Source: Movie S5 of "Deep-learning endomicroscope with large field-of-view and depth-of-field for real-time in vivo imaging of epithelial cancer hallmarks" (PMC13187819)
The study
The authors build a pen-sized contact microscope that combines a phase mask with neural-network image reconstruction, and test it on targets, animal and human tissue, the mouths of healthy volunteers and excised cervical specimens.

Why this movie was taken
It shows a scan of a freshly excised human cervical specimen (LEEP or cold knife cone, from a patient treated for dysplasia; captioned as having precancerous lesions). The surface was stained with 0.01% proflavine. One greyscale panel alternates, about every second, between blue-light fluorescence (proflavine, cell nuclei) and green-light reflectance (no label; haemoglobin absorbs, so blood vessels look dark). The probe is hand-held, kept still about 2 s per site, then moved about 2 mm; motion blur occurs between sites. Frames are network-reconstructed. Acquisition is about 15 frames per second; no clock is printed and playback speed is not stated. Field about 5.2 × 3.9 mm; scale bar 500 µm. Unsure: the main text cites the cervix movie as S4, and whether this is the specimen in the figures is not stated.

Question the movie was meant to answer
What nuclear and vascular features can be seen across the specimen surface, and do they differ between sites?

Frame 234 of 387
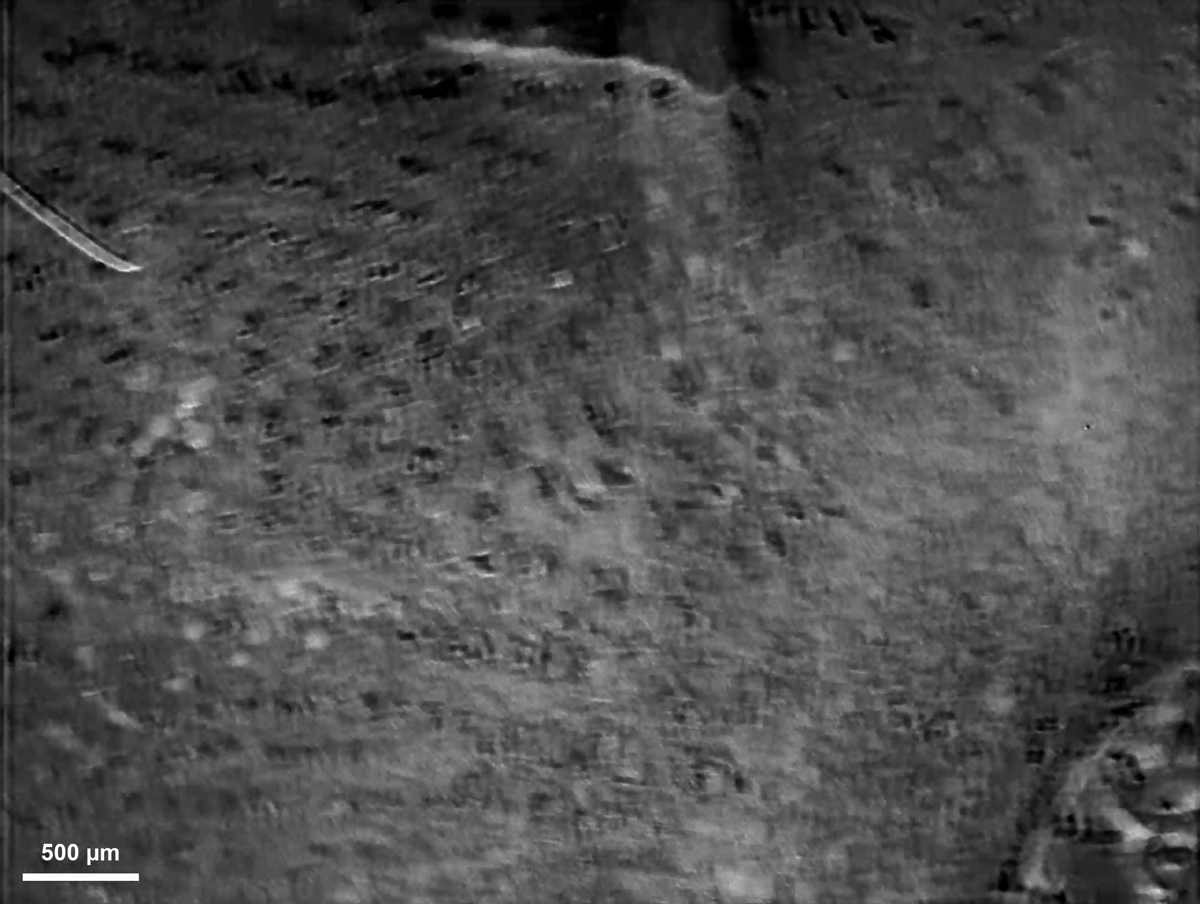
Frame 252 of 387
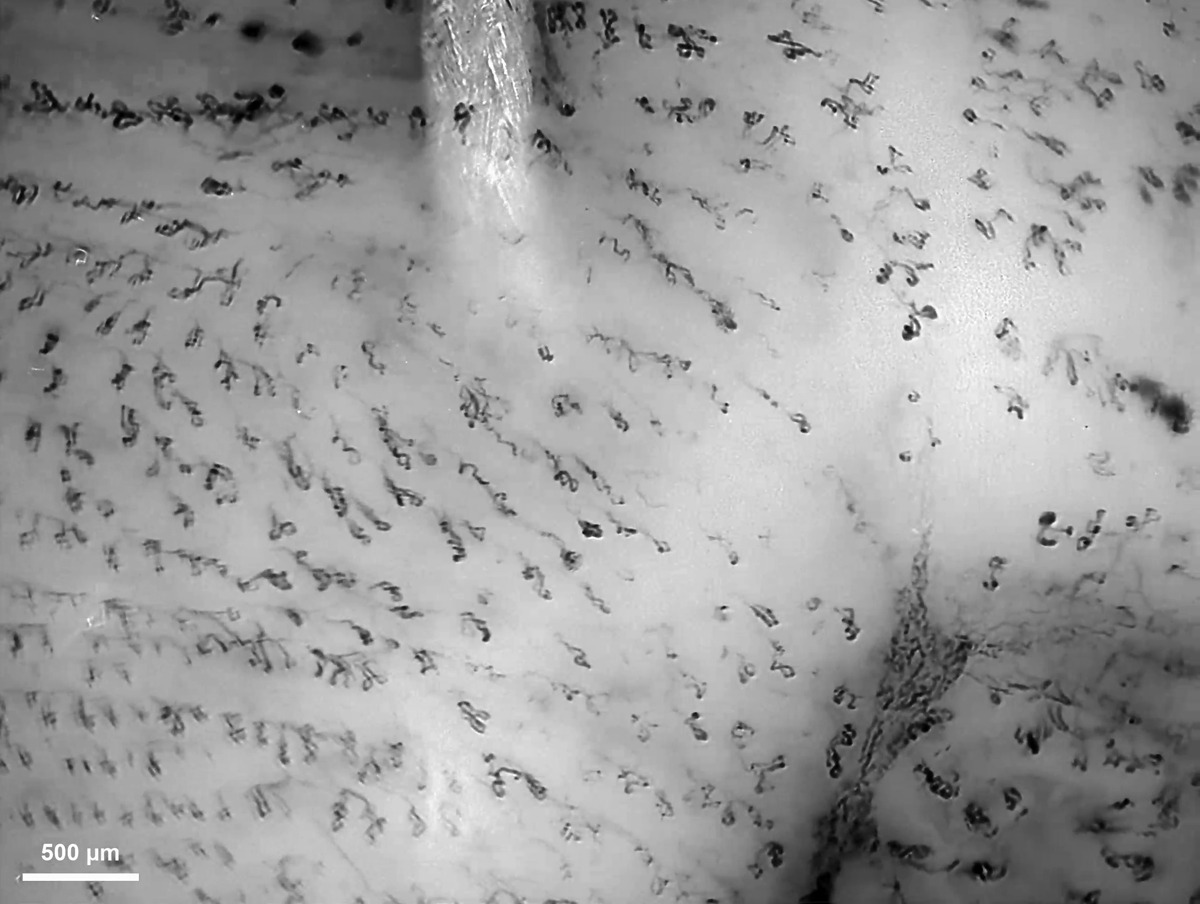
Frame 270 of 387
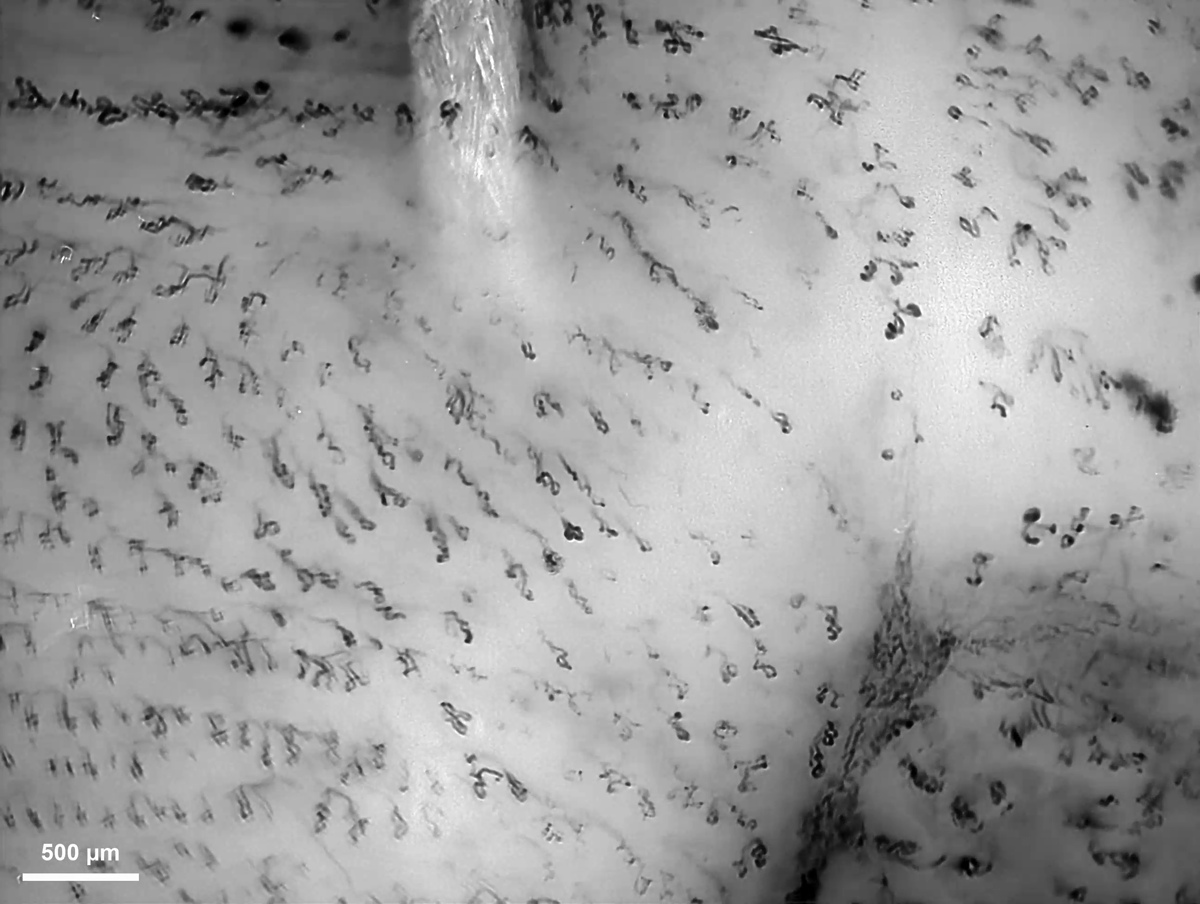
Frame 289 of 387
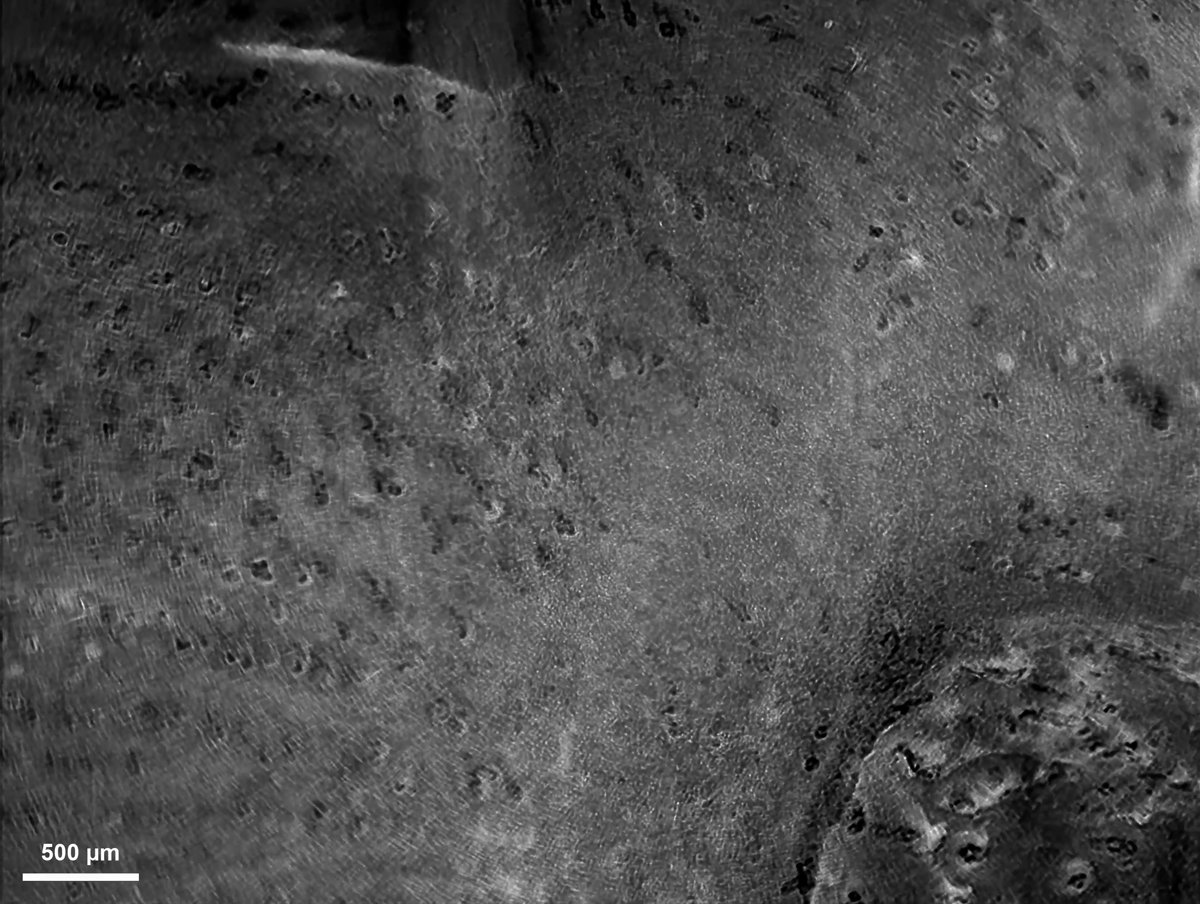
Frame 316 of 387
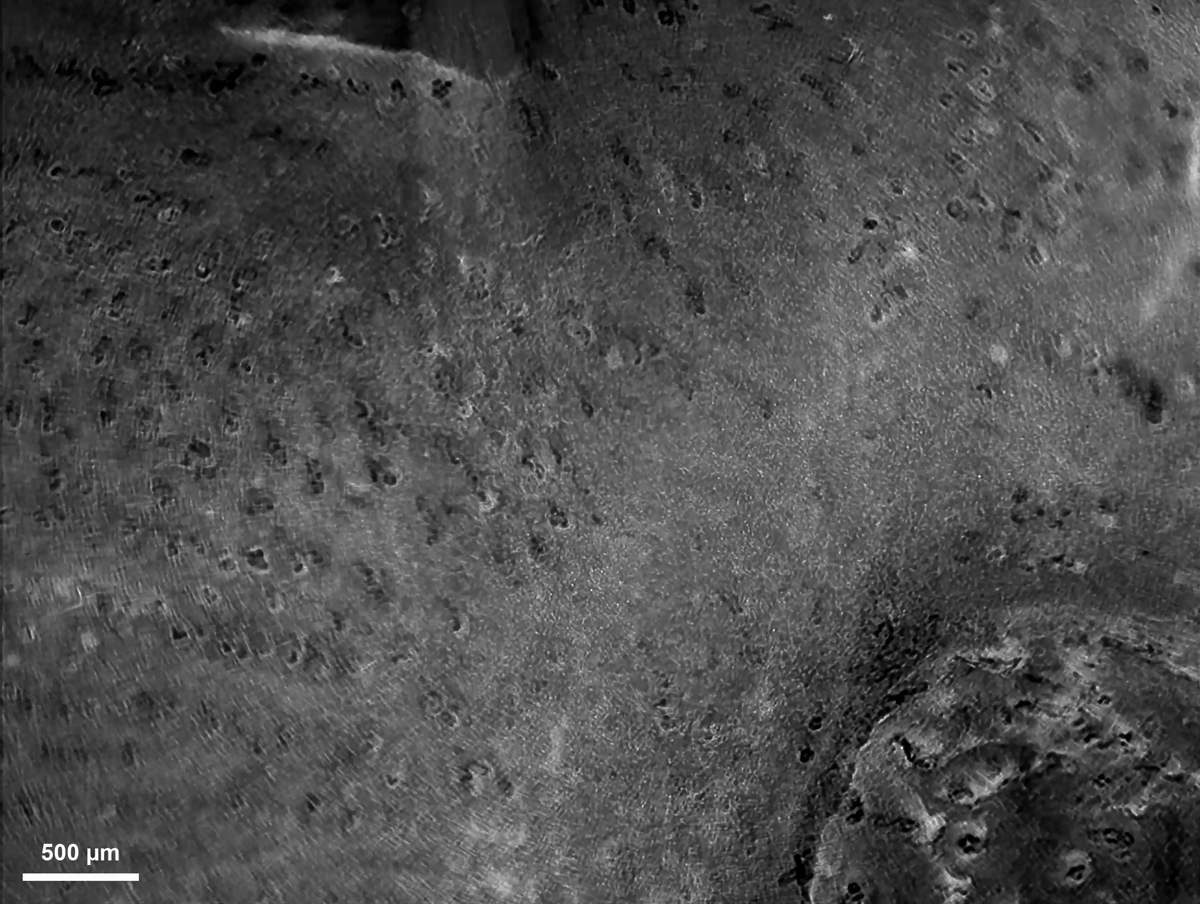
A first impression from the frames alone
The patch may be columnar (villous) or early metaplastic epithelium, making its border a squamocolumnar junction. Frames: the even proflavine grain ends at a curved border. Inside are rounded lobes, bright folds and dark hollows, and at least one oval lobule encloses a pair of thick coiled loops in green light (frames 270-309). Established: endocervical columnar epithelium is about one cell thick and thrown into villi with central capillaries, so its vessels look thick and close to the surface; metaplasia fuses these villi. Inference: lobules with their own vessels fit this better than flat squamous dysplasia. The notes set aside a glandular surface because no gland openings were seen, but villi do not need visible openings. This changes where the junction, the usual origin of dysplasia, would lie.

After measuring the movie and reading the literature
Rough patch's edge is the labelled squamocolumnar junction
The rough, folded, darker patch on this one cervical specimen is real, and its upper-left edge lies inside the spot that the paper's own supplement (Fig. S9) already labels as the junction between the flat outer lining and the glandular inner lining of the cervix.

First, what is missing: there is no histology, epithelial marker or depth sectioning for this patch, so its cell type is inferred. Only one patch, in one specimen, was available.

The observation itself is sound. Beyond a curved border the surface becomes folded, with bright ridges, dark hollows and coiled vessels. Coarse relief was higher inside than just outside in 50 of 50 sharp fluorescence frames, and green light was darker inside in 67 of 67. The same sensor pixels, when they covered squamous tissue earlier, were bright and smooth, so the contrast belongs to the tissue. Vessels cover 22-24% of the patch against 11-17% of squamous fields.

Several measurements went against the first reader. Vessels are at most slightly wider, and not wider than the top squamous field at the last stop. Fine fluorescence grain does not end at the border; its contrast was higher inside in 50 of 50 frames, perhaps because ridges add to it. Only one clear oval lobule and two bright-ringed tufts were seen among about a dozen tufts. Relief as strong, and rims with vessel tufts, also occur on tongue. None of these signs alone identifies columnar villi.

The deciding evidence is the supplement. Eight of eight vessel landmarks read from the SCJ zoom of Fig. S9 fit frame 387 with one shift, rotation and scale, to 17 µm rms; 3,000 shuffled pairings never did better than 126 µm. The movie therefore shows the Fig. S9 specimen, and the authors' squamocolumnar junction box sits on the dark mesh and the upper-left edge of the patch. The stitched map shows the patch as one lobe of a folded, dark ring round the central opening, where endocervical mucosa belongs. The CIN 3 box lies elsewhere. The proposed junction is thus the paper's own label, for the roughly 1 mm it covers. The main text cites this figure as S8 (actually porcine tongue) and the movie as S4, so the link is easy to miss.

Columnar mucosa is the best reading of the interior. It fits published contact endomicroscopy, in which columnar epithelium looked wavelike with bright folds round rounded sections (PMC8357321). Immature metaplasia over part of it stays open, because cells and layers are not resolved and Fig. S9, unlike Fig. 6, has no histology panel. Sections across the border stained for p63, keratin 7 and mucin would decide.

Interest is low: the pattern is real, its junction is already labelled in the source, and the villous or metaplastic refinement is known anatomy that these images cannot test.

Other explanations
1) Immature metaplasia or mixed transformation zone over much of the patch, about 22%: for, it adjoins the junction and its coiled tufts resemble squamous papillary loops of similar width; against, strong relief and darkness. Not testable here. 2) Eroded or denuded stroma or stained mucus folds, about 6%: for, sharp bright rim, dark hollows, swabbing before staining; against, organised tufts and a ring round the os. 3) High-grade dysplasia in the patch, about 2%: Fig. S9 puts CIN 3 elsewhere, with even grain and a fine vessel net. 4) Optical or reconstruction artefact, under 1%: absent at the same pixels over squamous tissue and moves with the tissue.

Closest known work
PMC13187819 (source, opened): same specimen and border, labelled SCJ; differs in not naming the patch interior and giving no histology for it. PMC8357321 (opened), nearest outside paper: acriflavine-stained LEEP tissue with matched histology; columnar surface wavelike, bright folds enclosing rounded sections; differs in its small field and no green-light vessel map. PMC3809345 (opened): microcolposcopy locating the SCJ; no lobule or vessel description in the passages read. PMC11997526, PMC7878191 (abstract openings only): transformation zone and metaplasia background. Left as new: only the contrast measurements and the landmark link from movie to Fig. S9.

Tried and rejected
Vignetting or lens-edge blur (same-pixel control). Chance resemblance to Fig. S9 (shuffled landmarks). Thick vessels as a villous marker. Loss of fine grain as the border marker (came out opposite). Relief or rim-plus-tuft as specific to columnar tissue (oral movies reach higher relief; tongue papillae have bright rims and vascular tufts). First registration script failed and was rerun.

